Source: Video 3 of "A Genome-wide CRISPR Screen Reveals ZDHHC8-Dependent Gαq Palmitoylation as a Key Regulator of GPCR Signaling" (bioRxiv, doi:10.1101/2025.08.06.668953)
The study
The authors use cultured Drosophila S2R+ cells stably expressing the adipokinetic hormone receptor (AkhR), a Gαq-coupled receptor, to search by genome-wide CRISPR knockout for genes that act in its signalling.

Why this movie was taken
It is part of the basic description of the cell line before the screen. AkhR-expressing cells are filmed live in a single grey panel of transmitted light (called brightfield in the figure legend, phase contrast in the methods), with no fluorescent marker. The cells most likely received synthetic AKH peptide (methods: 10 µg/mL, on concanavalin A-coated glass); Video 2 is the DMSO control. The text is inconsistent: it also cites Video 3 once as a DMSO control for live F-actin imaging, so the treatment is not fully certain. There are 25 frames; no clock is printed and the frame interval is not given. The related figure covers about 180 seconds after addition. The printed scale bar is 80 pixels; its size in µm is not given.

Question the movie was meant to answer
Does the shape or surface of AkhR-expressing cells change over the minutes after the peptide is added, and if so how?

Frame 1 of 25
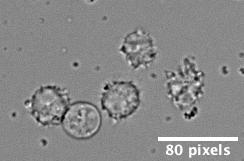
These are Drosophila S2R+ cells, a haemocyte-like line whose plasma membrane rests on a thin cortex of actin and myosin. Actin assembly pushes out ruffles and lamellipodia, while myosin II contraction rounds the cell and can drive blebbing. The cells stably express AkhR, the receptor for the fat-mobilising hormone AKH. In Gαq signalling generally, an activated receptor turns on phospholipase Cβ, which cleaves PIP2 into IP3 and diacylglycerol, releasing stored calcium and activating PKC. In many cells Gαq also activates RhoGEFs of the Trio family, and so Rho1 and myosin. Either branch, or loss of PIP2 from the membrane, could remodel the cortex within seconds to minutes. The experiment asks whether the peptide, most likely AKH, does so.

At the start the five cells differ. Three are roundish with short, uneven projections around the rim, consistent with ruffles or small folds. A fourth is irregular, with longer knobbly extensions that suggest a more active or less well-attached edge. The fifth, touching a rough neighbour, has a smooth, taut outline and granular contents; it may be rounded for mitosis, swollen, or simply quiescent. Without a pre-addition frame, the roughness cannot be credited to AkhR, so each cell serves as its own baseline.

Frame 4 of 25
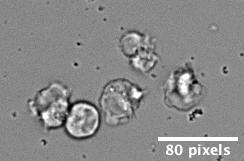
All five cells change abruptly and together within the first frame step, which suggests a trigger they share: the peptide, or the disturbance of adding it, though the moment of addition is not shown. The four rough cells swap many fine projections for a few large lobes, folds and pointed corners, then keep reshaping. The upper cell pinches into unequal lobes whose arrangement shifts each time, so this is unlikely to be cytokinesis. Uneven actomyosin contraction, squeezing cytoplasm toward weaker cortex, would fit its smooth bulges. The middle cell draws out a sharp corner, loses it, then broadens into a thin margin with a refractile peak elsewhere, suggesting that protrusion and retraction sites move. The irregular cell loses its knobbly extensions and gathers a thick mass beside a thin, sheet-like margin, where actin-driven spreading is plausible.

The smooth cell stays round at nearly the same radius, but it responds too: the contrast of its rim about doubles and its interior separates into bright and grey compartments. Specks stuck to the glass stay about as sharp, so focus explains little of this; the cell has probably become taller and steeper-sided as cortical tension rose. Gαq acting through Rho1 is a candidate driver, but these frames cannot separate it from calcium signalling or PIP2 loss.

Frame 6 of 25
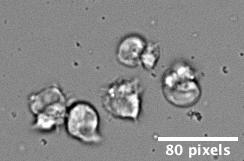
The smooth cell's outline now gives way: it gains a small bump on the side away from its rough neighbour, which lengthens into a tapered protrusion, while a smaller bulge appears near the contact. Its refractility had already risen with the other cells' first change, so only the outward deformation is late. A cortex that first tightened evenly and then yielded at a weak point would fit, and makes quiescence or stable mitotic rounding less likely. Less receptor or a stiffer starting cortex could also delay it.

In the upper cell, the smooth lobe enlarges as the rough part compacts. If both belong to one cell, contraction on the rough side is probably pushing cytoplasm across the constriction into softer cortex, like a very large bleb. The rightmost cell's margin becomes a smooth, nearly circular rim around a clear half, with refractile material gathered opposite. This could be a spread lamella or a fluid-filled bulge, so my earlier sheet reading is less secure.

The middle cell becomes spiky all round, then pulls one side straight between corners, consistent with contraction between adhesions.

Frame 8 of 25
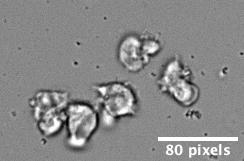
The cells are now cycling through rounded bulges that fill and retract, which points to contraction-driven blebbing more than to steady spreading. The rightmost cell shows this best: its clear half narrows modestly and becomes a separate oval lobe, set off by a constriction from a pointed, refractile cap. The cell then elongates, and a thin clear crescent bulges beyond an inner boundary at one end. That resembles membrane lifted off the cortex and filled with fluid before granules enter, so the earlier spread-lamella reading is now less likely.

The smooth cell's tapered tip becomes a bright bulb, then a broad, blunt cap that has shifted along the cell edge, so cytoplasm probably keeps flowing into this weak spot. The middle cell rounds up between persistent pointed corners and pushes out a blurred bulge, perhaps lifted off the glass. The upper cell keeps its constriction while small bulges form beside it, further against cytokinesis.

Rho1-driven myosin contraction downstream of Gαq would fit, but remains untested here.

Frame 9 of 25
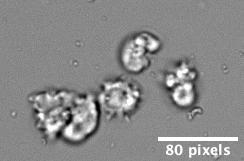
The cells keep swapping one kind of surface for another, so the cortex seems to be repeatedly giving way and being rebuilt rather than settling into one shape. The smooth cell's blunt cap merges into a broad, rounded end, while small bumps roughen its opposite side near the neighbour, as if the weak site has moved. The rightmost cell loses its clear crescent and breaks its pointed half into a cluster of small round beads, consistent with many small blebs above a compact, rounded body.

The middle cell loses its large corners and blurred bulge and is ringed by short spikes again. These could be filopodia, retraction fibres, or membrane folding as bulges are pulled in. The upper cell's lobes now join in a continuous bean shape around a notch, supporting one deformed cell rather than two.

The focal plane has shifted, so some fine texture, and perhaps the lost crescent, may reflect viewing height.

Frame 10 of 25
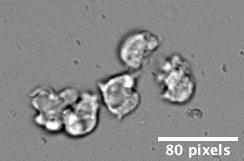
The cells swing back from fine surface projections to larger lobes and sheets, suggesting that membrane held in small folds and spikes can be reused as bulges fill or the edge spreads. The middle cell shows this best: its ring of short spikes gives way to a broader body with taut edges between pointed corners and a thin margin beyond an inner boundary. Returning corners fit contraction between adhesion sites, and make at least some of the spikes likely to be temporary folds or retraction fibres.

The irregular cell trades its rough rim for several rounded lobes. The rightmost cell's beads partly merge into a wider, granular body, as expected if small blebs are reabsorbed. The smooth cell keeps one rounded end, now set off by an internal boundary, while its opposite end becomes angular. The upper cell's lower lobe shrinks and its notch opens, again favouring one deforming cell.

Focus shifts again, so the outlines are safer evidence than texture. The cycling does not identify Gαq as its cause.

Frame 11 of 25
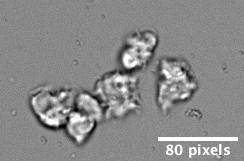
The cells keep cycling out of step with one another, which suggests that each runs its own local rounds of contraction and cortex repair, though a receptor signal could still start or intensify them. The middle cell loses its taut corners and returns to a frayed, spiky rim, while the rightmost cell does the opposite: its round end becomes angular, with one straight side ending in a tapered tip. Contraction between adhesions would again fit.

The smooth cell now narrows sharply between a curved upper lobe and a lower lobe drawn to a point. The point argues against a purely fluid-filled bulge, and probably reflects rebuilt cortex under tension or local attachment. The narrowing could be cytokinesis only if it persists. Its rough neighbour gathers separate lobes into one broad, smooth edge, and the upper cell's notch largely fills as it becomes a compact, lobed oblong.

Whole outlines change within one frame, so intermediate steps, including individual blebs, are probably being missed.

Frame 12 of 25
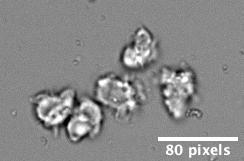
Several cells now pull their bodies in while thin membrane stays at or beyond the edge, as if contraction of the main cortex is partly uncoupled from the periphery. In the middle cell, the frayed mass becomes a compact, rounded body with faint folds and fringes outside it, roughly over ground it occupied before. Membrane left behind by retraction, perhaps held by adhesions, fits best, though thin actin ruffles are possible. The smooth cell's rough neighbour also compacts, with folds along its upper rim. Its new thin spike reaches past the former edge, so this is more likely a filopodium than a simple retraction fibre.

The smooth cell loses its sharp waist and point, and a curved fold now wraps beside a rounded lobe, which weakens the cytokinesis alternative. The upper cell's notch reopens between a narrow lobe and a broad one, so its compaction was temporary. The rightmost cell becomes a beaded wedge whose taper has shifted and broadened, suggesting that tension was redistributed.

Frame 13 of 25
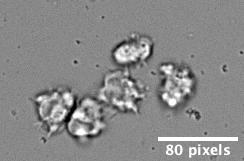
The cells' contraction and attachment again change independently. The rightmost cell withdraws its tapered end, leaving a shorter body with round, refractile beads where the taper was and a second knobbly cluster at the opposite end. Loss of an anchor followed by contraction and blebbing would fit, although focus has shifted and may exaggerate the beads' brightness.

The middle cell's compaction is reversed: its ragged, pointed rim now reaches into ground occupied by detached-looking fringes, so the periphery was probably still connected and reusable. The smooth cell's rough neighbour breaks its broad edge into lobes, and its thin spike is succeeded by a wider-based, tapered process. This could be a filopodium reinforced by membrane or an adhesion pulled taut; it no longer clearly favours a simple filopodium.

The upper cell draws its two lobes into a smooth oval with only small bumps and a fine strand outside, further evidence against a stable division furrow. The smooth cell remains lobed and folded.

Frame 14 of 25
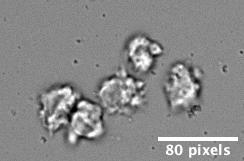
The upper cell relocates much of its body within one frame, which suggests weak or short-lived attachment combined with strong contraction. Its smooth oval withdraws at one end and is replaced by a curved body aimed toward the middle cell. A small angular lobe now sits beyond a tight cleft on its outer side. Contraction probably pushed cytoplasm through a local gap in the cortex, although the whole cell could also have pivoted. The lobe is much smaller than the main body, so a budding bulge fits better than cytokinesis.

The rightmost cell loses its round beads and lengthens into a granular, broad-based body, again consistent with blebs being reabsorbed. The middle cell rounds on one side while separate small lobes crowd the other, so its cortex is behaving asymmetrically.

The smooth cell grows a small bulb at its lower edge. Its neighbour's tapered processes shorten to ragged points, so any reinforcement or anchorage of them was brief.

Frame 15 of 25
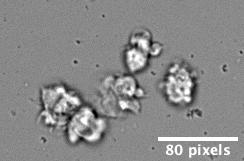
The cells now separate thick, contracted cytoplasm from thin membrane more sharply, as if contents are squeezed into some compartments while other regions flatten or stay attached. In the middle cell, the rounded side gives way to a faint, folded sheet, and refractile material gathers opposite in a rounded lobe, a small bulb and an angular lobe. Because the sheet lies largely where the body was, flattened or left-behind membrane is more likely than a newly advanced lamellipodium, though some actin-driven spreading is possible. The rough neighbour of the smooth cell similarly shows a thin, straight-edged corner beside a dense mass, consistent with tension between adhesions.

The upper cell is pinched into a dense lower lobe and a clear-capped upper lobe, and its small side lobe has rounded up. Pressure-driven bulging fits this three-part shape better than cytokinesis. The rightmost cell retracts its broad base into a compact, beaded body, probably contraction with renewed small blebs. The smooth cell bulges toward the middle cell.

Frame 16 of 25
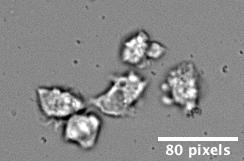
Four of the cells move from bulging toward angular, taut shapes, which suggests that rebuilt cortex is now pulling between attachment points. The middle cell shows this best: its separate lobes and faint sheet become one elongated body with a concave edge and a tapered end toward the left-hand pair. The body now occupies the sheet's ground, so the sheet was a connected, thin part of the cell rather than membrane left behind. Flattening also exposes a large rounded interior region, possibly the nucleus, and a small vacuole-like body.

The rough neighbour draws its lobes into a pointed spindle, leaving faint strands that could be retraction fibres. The smooth cell loses its bulge and becomes polygonal. The upper cell's two main lobes merge, again against a division furrow between them, but its side lobe persists and becomes pointed; a pinched-off fragment or small adhering cell is now possible.

The rightmost cell broadens yet carries two round blebs on one side, so bulging has not stopped everywhere.

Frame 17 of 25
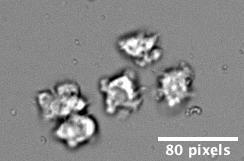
The taut, angular phase was brief: the cells pull in again and break up into lobes, so tension between attachment points is not stabilising their shape. The middle cell withdraws the taper that reached toward the left-hand pair and becomes compact, with small lobes at its corners and ragged strands on the side facing the rightmost cell, probably folds or retraction fibres. Thick cytoplasm now forms an arc around the rounded interior region, whose persistence through this change supports a nucleus. The smooth cell's rough neighbour splits from a spindle into several rounded lobes, as expected if contraction forces cytoplasm through weak cortex.

The rightmost cell loses its two round blebs and retracts from its lower end, although a faint halo there could be a thin or out-of-focus bulge. The upper cell moves oppositely, drawing into a sharp-cornered wedge. Its side lobe shrinks and rounds, apparently linked by small beads, so a separate adhering cell is less likely. Focus has shifted, making fine texture less reliable.

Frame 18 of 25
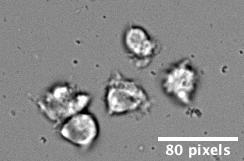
The cells draw their main bodies into smoother, firmer outlines and leave a ruffled fringe outside, again as if the contracting cortex were partly uncoupled from the peripheral membrane. The upper cell goes from a sharp-cornered wedge to a smooth oval, with faint folds and a pale flap over ground its beads and side lobe had held. The side lobe is no longer distinct, so it was probably resorbed or emptied, which further weakens the separate-cell idea.

The middle cell's thick arc thins into a rim around the broad interior region, and a textured margin surrounds the body on two sides. Cytoplasm has probably redistributed around the nucleus. The rightmost cell extends a taper again, but only along one edge of the former halo, and most of that ground is now clear. The halo could have been a thin or out-of-focus bulge since withdrawn, so its nature stays open.

The smooth cell becomes a taut teardrop, while its neighbour gathers into two thick masses beside a thin margin with fine outer strands, possibly retraction fibres. Focus shifted again, so rim sharpness is weak evidence.

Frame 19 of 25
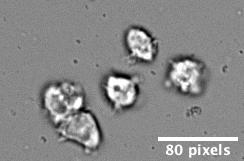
Three of the cells take in their peripheral membrane and contract into thicker bodies, so most of the fringe outside the cortex was still connected and could be recovered. The middle cell shows this best: its textured margins are gone, leaving a small, highly refractile body with one small bulb and a short strand, perhaps a bleb and a retraction fibre. The broad interior region is no longer distinct, probably because the nucleus is hidden by thickened cytoplasm; a small, dark vacuole-like spot now stands out. The upper cell loses most of its pale flap and gains a blunt corner, while the rightmost cell withdraws its taper and becomes a rounded cluster of lobes, suggesting lost anchorage and renewed blebbing.

The smooth cell goes the other way, broadening from a taut teardrop into a flatter, granular body with a concave edge and short spikes, consistent with spreading between adhesions. Its neighbour loses its thin margin and rounds up around several compartments. These opposite changes again favour locally timed contraction, even if Gαq sets its overall level.

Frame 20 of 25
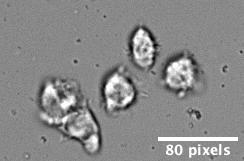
The smooth cell's brief spreading gives way to squeezing. Its broad, concave-edged body narrows, and a rounded lobe now sits beyond a constriction at its free end, while a thin point rises beside its neighbour. Contraction probably drives cytoplasm into weaker cortex at one end while the other is held under tension. The lobe is far smaller than the body, so a bleb-like bulge fits better than cytokinesis.

The neighbour pushes out a knobbly arm near the contact, while its opposite side becomes a dim, granular margin, consistent with cytoplasm shifting away from it. The middle cell re-forms corners, and a grey interior region reappears, supporting a nucleus hidden by thickened cytoplasm; its dark spot is no longer distinct, so a stable vacuole is less certain. A faint strand lies outside the compacted body, on ground its ragged edge held two frames before. A retraction fibre or thin membrane left attached would fit, although no connection to the body is visible.

The upper cell tautens into a spindle with short side spikes, while the rightmost cell compacts, leaving a faint fringe and one small bleb.

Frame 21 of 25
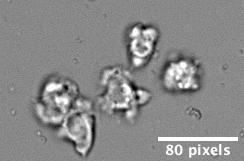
The middle cell abruptly swaps compaction for outward spread: its thick, smooth-rimmed body flattens into a ragged one, with lobes on several sides and a pointed flap facing the rightmost cell. The flap fills the place where the faint strand lay, so that strand was probably the tip of a thin, connected process that has now filled with cytoplasm. Squeezing cytoplasm into such processes while cortical tension falls elsewhere would fit, though actin-driven spreading could contribute. The grey interior region broadens again, supporting a nucleus uncovered as the cytoplasm thins.

The upper cell loses its spindle shape and bulges into two lobes at one end and one at the other, around a ring-like centre that may be its nucleus. The smooth cell's rounded end lobe becomes a tapered point, so cytoplasm was drawn back without division. Small lobes appear at its contact with its neighbour, of uncertain ownership. The rightmost cell becomes densely beaded above one straight edge, suggesting renewed small blebs, though focus has shifted.

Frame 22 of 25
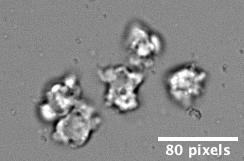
The cells again reverse their local pattern of squeezing and tension. The middle cell withdraws its pointed flap within one frame, so the outward spread was not stabilised. Its sides now curve inward between two pointed upper corners and a lobed lower end, consistent with contraction between attachments. A cytokinetic waist is possible but unlikely unless it persists.

The upper cell loses its three-lobed shape and draws its body away from the middle cell, while a crescent-shaped lobe bulges beyond a cleft on its outer side. Faint lumps now lie where its lower lobe was, perhaps thinned, still-connected membrane, although the middle cell could have contributed. Its ring-like centre has gone, so calling that the nucleus was premature.

The smooth cell pulls in its point and rounds into a granular body with a bumpy rim, while its neighbour squeezes out rounded lobes at opposite ends. The rightmost cell's beads partly merge and its straight edge becomes a dim, tapered margin, suggesting bleb reabsorption and renewed extension.

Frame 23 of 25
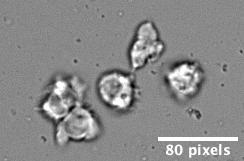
The middle and upper cells now move in opposite directions, one contracting and the other stretching out. The middle cell loses its waist and pulls its corners into a smooth, nearly round body, which argues against a cytokinetic furrow and suggests tension has become more even around its cortex. Short spikes and specks remain on its right side, probably folds or retraction fibres. A broad grey interior region, probably the nucleus, and a vacuole-like spot are both distinct.

The upper cell lengthens, with a smooth, clear lobe at one end and a taper at the other that re-enters the ground of the faint lumps, supporting their being its own thinned membrane. A fine strand runs from this taper to a small bulb beside the middle cell, so the two may be tethered, though ownership is unclear.

The smooth cell has a rounded, ring-edged centre between two thin flaps, as if its body contracted while peripheral membrane stayed out. Its neighbour loses its opposed lobes, and the rightmost cell withdraws most of its tapered margin.

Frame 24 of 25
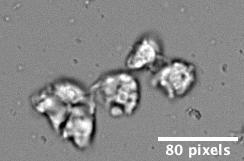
The middle cell's even, rounded tension fails within one frame, and its body opens into lobes and compartments. A smooth round bulb sits across a dark gap at its lower end, most likely a bleb whose neck is out of focus, although a pinched-off fragment is possible. The ring-like compartments inside could be vacuoles, fluid taken up by ruffling, or overlapping folds. Its presumed nucleus is no longer distinct. A thin, tapered margin reaches the left-hand pair, consistent with protrusion or membrane pulled out by contact.

The smooth cell loses its ringed centre and flaps and draws to a blunt taper, while its neighbour spreads into a dense dome and a pointed sheet, as if held under tension between attachments. The upper cell retracts its clear lobe and taper into a thick oval, and the fine strand is gone, so any tether to the middle cell was brief. Faint granular material now lies between it and the rightmost cell, possibly thinned membrane from either.

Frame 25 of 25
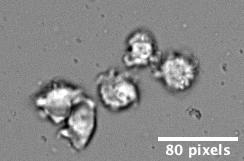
The cells are still remodelling in the last frame, with no sign of settling. The middle cell closes its lobes into a rounder body, losing the lower bulb with no fragment left behind, so a reabsorbed bleb is now the better reading. Its margin toward the left-hand pair also withdraws, while a ragged fringe remains along its upper side. One small ring and the adjacent dark spot keep their places, favouring vacuoles over folds there.

The rightmost cell pulls in its arms and becomes round and finely beaded, consistent with contraction plus many small blebs or folds. The upper cell squeezes into a dense core between two crescent lobes, and beaded material still links it toward the rightmost cell. The smooth cell tautens into a leaf shape, and its neighbour gathers its sheet into one cornered body.

Five bodies remain without a lasting furrow, so contraction, blebbing and re-spreading fit better than division. The DMSO-treated cells of Video 2 mostly keep compact, rounded outlines over the same number of frames, so remodelling this vigorous is not simply how the line behaves on the dish. That favours a peptide effect without identifying Gαq as the route.

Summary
S2R+ cells set their shape through a thin actomyosin cortex: actin pushes the edge out, myosin tension rounds the body, and pressure inflates weak cortex into blebs. Gαq signalling could alter this through Rho1 (a Gαq-Trio-Rho route is known in C. elegans, PMC3280986), calcium or PIP2 loss. Times are frame numbers only, because the interval is unknown.

At frame 1, four cells have rough rims and one is smooth and round. All change abruptly by frame 2: the rough cells form lobes, folds or corners, and the smooth cell turns more refractile at nearly the same radius, probably by becoming taller. Its outline yields at frames 5 to 6. From frame 8 all five alternate between bulges, compact bodies, taut corners and thin margins, without settling. The middle cell has corners at frame 10, lobes beside a thin sheet at 15, a compact body at 20 and a rounder one with a ragged fringe at 25. Optical contrast stays higher than at the start, consistent with thicker bodies. Repeated contraction, bleb filling and cortex repair, with brief attachment, probably explain this. No division furrow lasts, and the cells stay near their starting places.

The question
Yes, shape and surface change strongly in all five cells. Fine projections or a smooth rim give way to large lobes, blebs, folds and pointed corners, which keep changing rather than leading to one final form. Frame 1 against 2 shows the onset, 6 and 10 the spread of bulging, and 15, 20 and 25 that it continues.

In the DMSO control, Video 2, five cells mostly keep compact, rounded outlines, with only small bumps and short processes. Similarity between successive images averages 0.84 to 0.92 per step there and 0.50 to 0.74 here. This supports a peptide effect, if this is the AKH movie and the two were filmed at the same interval. It does not show when the peptide arrived: whether frame 1 precedes it is not stated, and some control cells also change most at their first step. There are only five cells in each movie, and Gαq dependence needs a knockout. Focus shifts weaken the evidence from fine texture, though not from whole outlines.

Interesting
1. The smooth cell's rim roughly doubles in contrast by frame 2, yet its outline yields only at frames 5 to 6. An evenly tightening cortex that later fails at a weak point would explain both; a stiffer mitotic cortex or less receptor could lengthen the delay. The order is clear, but its cause is a guess from one cell. Imaging tagged AkhR, myosin and a DNA marker together would test this.

2. The cells change together at the first step, then cycle out of step: at frame 20 the upper cell is a taut spindle while the smooth cell bulges at one end. A shared trigger may raise contractility while each cortex times its own cycles. S2R+ cells do contract when another GPCR ligand, Fog, is added (PMC10568788). I am fairly confident of the timing, less so of the mechanism. Myosin and calcium reporters, with Rho kinase inhibition or Gαq knockout, could separate these.

3. Thin peripheral membrane seems to be reused: the middle cell's faint sheet at frame 15 is reoccupied by its body at 16. Cortex and membrane may partly uncouple, perhaps through PIP2 loss, since PIP2 binding helps control moesin, a membrane-to-cortex linker (PMC7073024). Reuse is moderately certain; the linkage idea is speculative. Membrane, PIP2 and moesin markers, imaged faster, would test it.

